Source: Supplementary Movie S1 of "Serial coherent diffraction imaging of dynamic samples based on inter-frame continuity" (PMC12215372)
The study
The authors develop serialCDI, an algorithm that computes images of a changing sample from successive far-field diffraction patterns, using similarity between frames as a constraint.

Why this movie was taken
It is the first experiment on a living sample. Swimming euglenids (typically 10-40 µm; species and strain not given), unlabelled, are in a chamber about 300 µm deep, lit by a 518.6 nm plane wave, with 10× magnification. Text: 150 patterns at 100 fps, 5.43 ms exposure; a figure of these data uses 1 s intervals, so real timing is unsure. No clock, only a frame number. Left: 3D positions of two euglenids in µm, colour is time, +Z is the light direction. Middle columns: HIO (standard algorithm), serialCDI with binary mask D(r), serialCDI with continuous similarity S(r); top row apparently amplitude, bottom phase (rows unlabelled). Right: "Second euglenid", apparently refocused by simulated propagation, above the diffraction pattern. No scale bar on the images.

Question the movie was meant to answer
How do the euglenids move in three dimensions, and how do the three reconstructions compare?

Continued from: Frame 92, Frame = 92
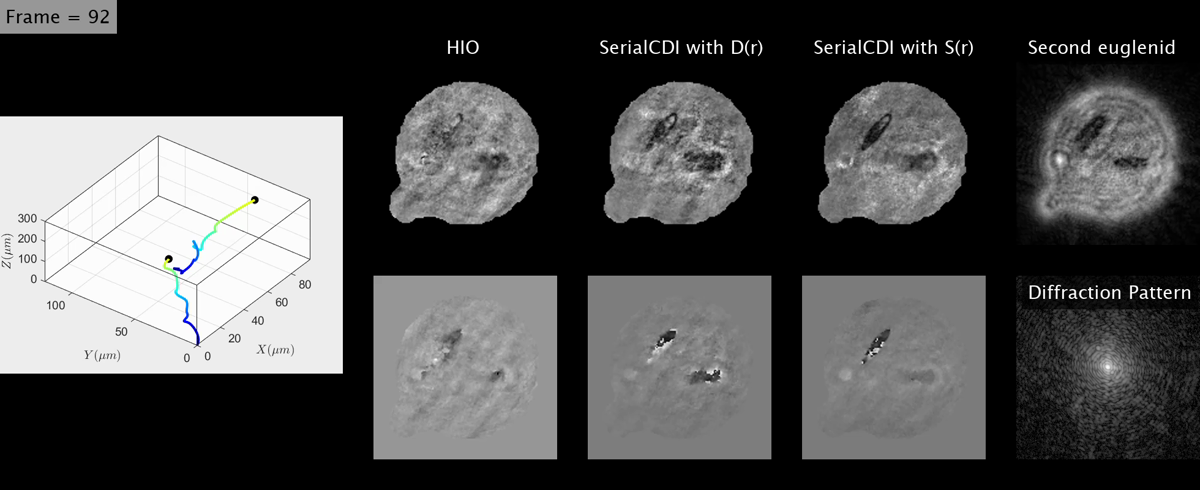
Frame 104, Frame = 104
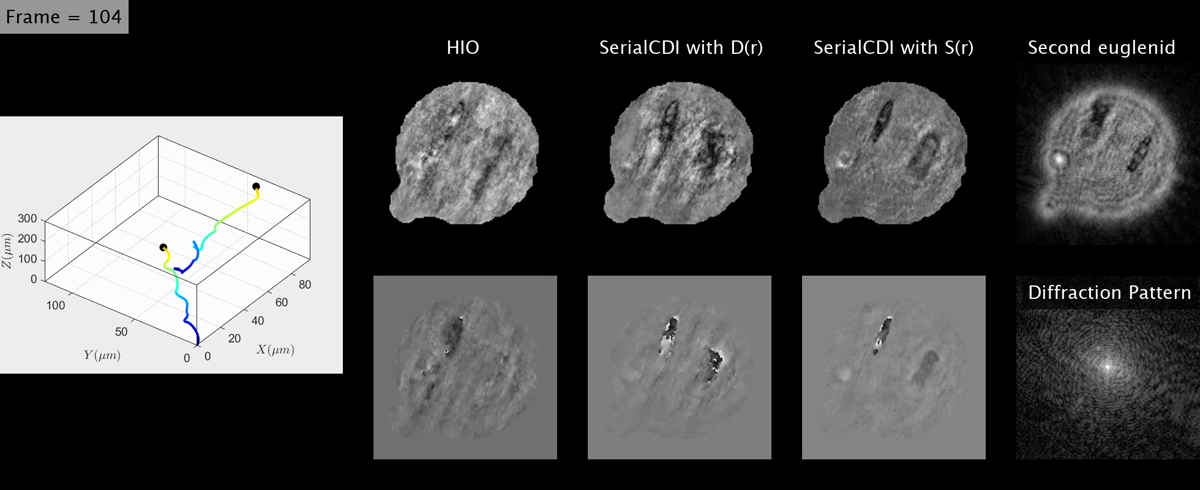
The second euglenid changes course, turning its body and then swimming along the new axis. After refocusing, the cell rotates some 60° from crosswise through oblique to steep, staying elongated apart from a brief broadening that could be foreshortening. Its track stops extending along X and hooks upward as the body shifts toward its new heading, so the flagellum has probably redirected thrust. At 100 fps the turn would span only a few beats of a *Euglena* flagellum, which beats 20-40 times per second (PMC11588070).

The swing goes well beyond its earlier range, so the regular helical wobble I favoured now looks less likely than a steering turn, although a wide helix remains possible. The cell was nearing the edge of the illuminated field; a step-down light response is conceivable, but untested here.

The first cell also steepens, by about 17°, and advances some 13 µm, faster than just before. This next steep swing comes about 28 frames after the last, so its helical rocking continues on time.

HIO loses the second cell and its phase spot among streaks, weakening the case for a stable dense feature; S(r) now outlines the body as a smooth oval.

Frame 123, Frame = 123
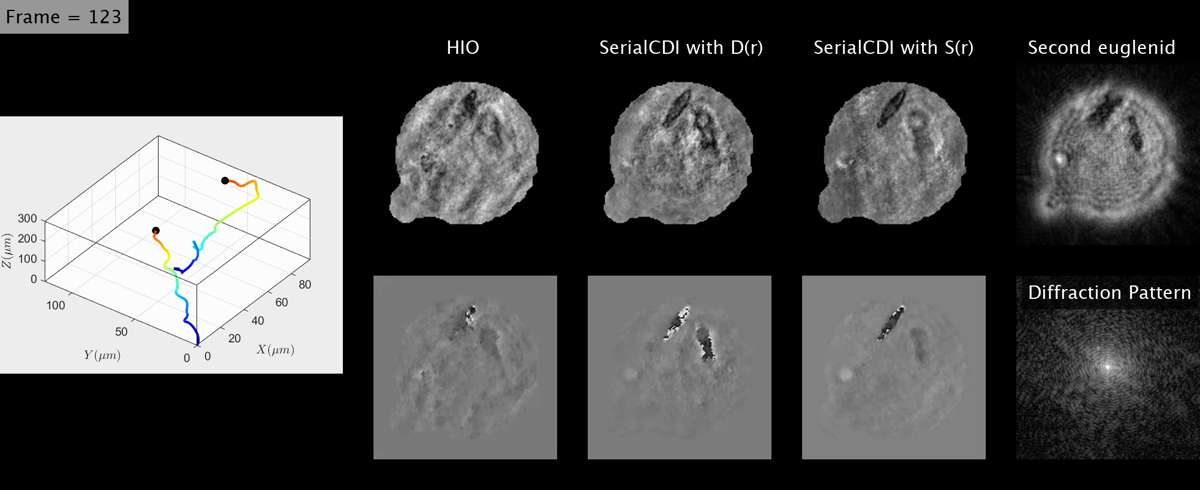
The second euglenid completes its turn and swims off on a new course, which now looks more like steering than regular helical wobble. After refocusing, its axis swings a further 45° or so in the same direction, through upright, mostly in the first third of the interval. It then roughly holds that lean while advancing toward the first cell. Its track leaves the old X-directed line at a corner and runs mainly along Y, with a small ripple that could be body wobble or depth noise. The flagellum has probably redirected thrust, then returned to forward propulsion. About 20-25 µm sideways in 19 frames is some 110-130 µm/s at 100 fps, plausible for *Euglena* but not decisive.

The first cell advances about 17 µm to the field edge and leans over again, reversing its earlier steepening while remaining a spindle. The lean is deepest near frame 119, about 28 frames after the previous one, as expected of a body rocking once per turn of a helix.

The bright spot stays put while both cells move. HIO recovers the second cell as a soft phase shadow; S(r) keeps both outlines smoother.

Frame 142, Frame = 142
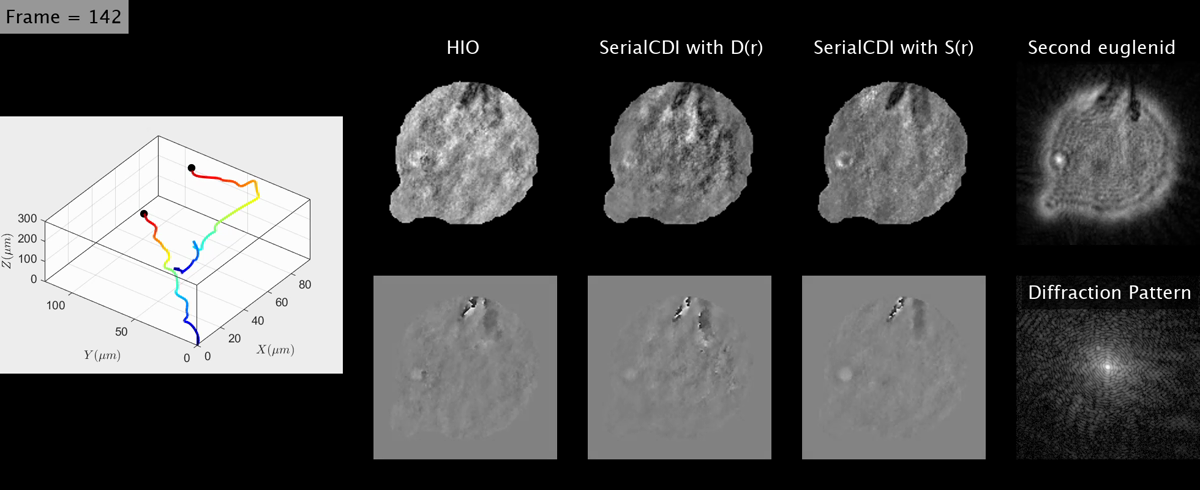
Both euglenids swim across the same edge of the illuminated field, so their apparent shortening is clipping rather than contraction. The second cell advances more than half a body length along its axis after refocusing, crossing the edge elongated, and its axis rocks by some 20° through upright and then back. Its track adds about 25 µm along Y, at a similar pace to before, then ends in a small upward hook; this could be a change of heading or depth, but clipping may bias the position. The first cell moves somewhat less, about 20 µm if sideways.

The first cell steepens, most strongly near frame 132, then leans over once more before its front end is lost. Its steep swings have now recurred about every 29 frames since frame 17, which favours a helical wobble over separate steering turns. One turn per 29 frames would be about 3.4 per second at 100 fps, brisk beside the roughly 1 Hz roll of *E. gracilis* (PMC11588070), whereas at 1 s spacing it would take half a minute. Shared flow could carry both cells the same way, but the stationary bright spot offers no support for it, unless it is stuck to a wall.

D(r)'s sharp spots in the second cell fade to the smooth shadow that HIO and S(r) show, so they were probably largely artefact; the first cell's spots persist in all three.

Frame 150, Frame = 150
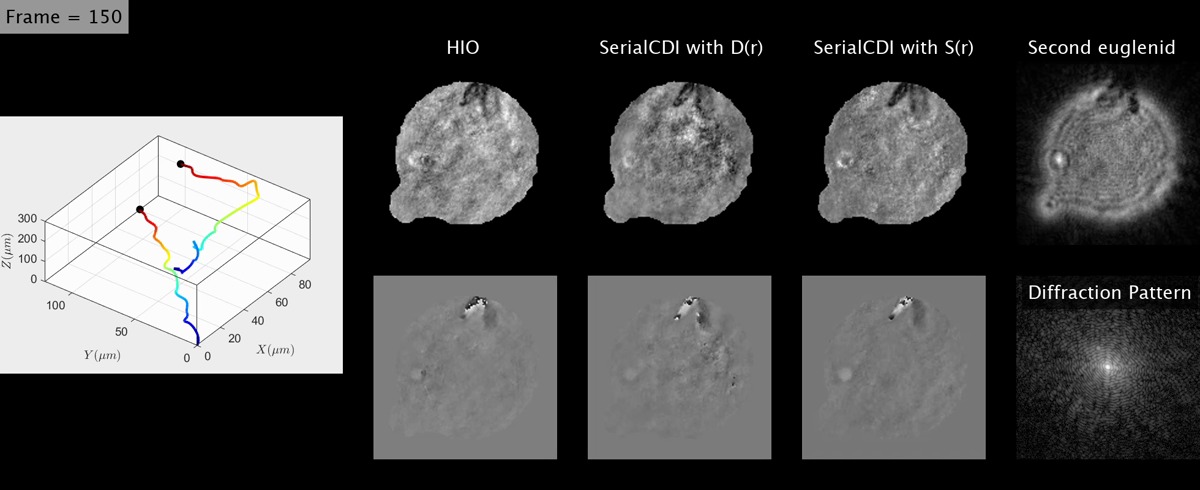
Both euglenids keep leaving the illuminated field. The second cell's track creeps at first, then runs along Y again, about 8 µm in total, so the small hook I flagged was probably a ripple from body wobble or depth noise, not a new heading. After refocusing, its remaining body shifts less than that, and clipping makes the final position least certain. The first cell moves only a few µm if sideways, and its visible row of phase spots shortens and leans more obliquely. The next lean of its 29-frame rocking falls due about now, so this fits, though with one end lost it could also be clipping.

Over the whole record the second cell covers roughly 130-150 µm sideways along its path. At 100 fps that averages about 90-100 µm/s, and the first cell averages about 90 µm/s while clear of the edges. Both are ordinary for *Euglena* (50-140 µm/s in one *E. gracilis* study, PMC5325543), against about 1 µm/s at 1 s intervals, so 100 fps is likelier overall if these cells swim normally. The second cell's sharp turn suggests steering, but without a resolved flagellum this remains inferred.

S(r) keeps the smoothest water phase, while D(r) retains grainy patches.

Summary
Euglenids are typically pulled forward by an anterior flagellum while the body rolls, and the pellicle holds or changes their shape. No flagellum is resolved here, so its role is inferred. At frame 1 the first cell lies elongated at the edge of the illuminated field; the second is a compact spot at another depth, probably a cell seen nearly end-on. Between about frames 8 and 30 the second tips into the image plane and its projection crosses the first. By frame 62 they separate, and both prove to be narrow spindles. From about frames 77 to 92 the second cell swims along its long axis, mainly along X, its body swinging one way and then back. Between about frames 87 and 117 it turns by roughly 130° in projection, then swims mainly along Y. The first cell rocks rhythmically by 15-20°, steepest near frames 17, 47, 77, 105 and 132, and its sideways advance quickens and slows along the way. By frames 142-150 both are leaving across the same edge. Neither clearly rounds up, so reorientation of a fairly stiff body probably explains most changes in outline. At 100 fps both average about 90-100 µm/s, plausible for *Euglena*.

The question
The movie answers partly. Both cells follow curved, changing paths at different depths. The first behaves like a helical swimmer, with a rocking period of about 29 frames; the second combines wobble with a sharp turn (frames 87-117). Sideways motion is well supported because plot and images agree. Z motion is less secure: the plot is one projection, depth may be noisy, and no independent depth measurement is shown. Taking image and plot positions together, the cells stay some 200 µm or more apart in Z, so their crossing is an overlap of projections, not a meeting. Speed and rocking rate depend on unsure timing.

S(r) gives the smoothest water throughout and usually the cleanest outlines (frames 35, 77, 92). D(r) keeps grainy patches and transient sharp spots. HIO merges, fragments or loses cells (frames 26, 77, 104). However, S(r) may smooth away real detail, and with no ground truth, accuracy cannot be ranked.

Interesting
1. The second cell's sharp turn near the field edge (frames 87-117) could be a step-down light response, in which *Euglena* turns when light drops (PMC11588070), or spontaneous steering. I am confident of the turn but not its cause. Both cells later cross the edge without a sharp turn, which weakens the light explanation. Compare turn rates at the beam edge and centre in many cells, and under light they sense poorly, such as red.

2. The first cell's steep swings recur about every 29 frames over five cycles, probably the wobble of a rolling, helically swimming body. Confidence is fairly high for the rhythm and moderate for the cause. At 100 fps this is about 3.4 Hz, faster than the roughly 1 Hz roll reported for *E. gracilis* (PMC11588070). A euglenid in the paper's Movie S2 rocks too, about every 65-70 frames. Calibrated timing and a resolved flagellum would show whether rocking is locked to the roll.

3. The first cell often shows dark margins around a paler middle (from frame 43; clear at 77 and 92), and the refocused second cell shows similar dark margins around frames 99-106. This could reflect peripheral plastids around a clearer core, but diffraction at the cell's edges could mimic it. Confidence is low. Chlorophyll autofluorescence and focus series of the same cells would test it.

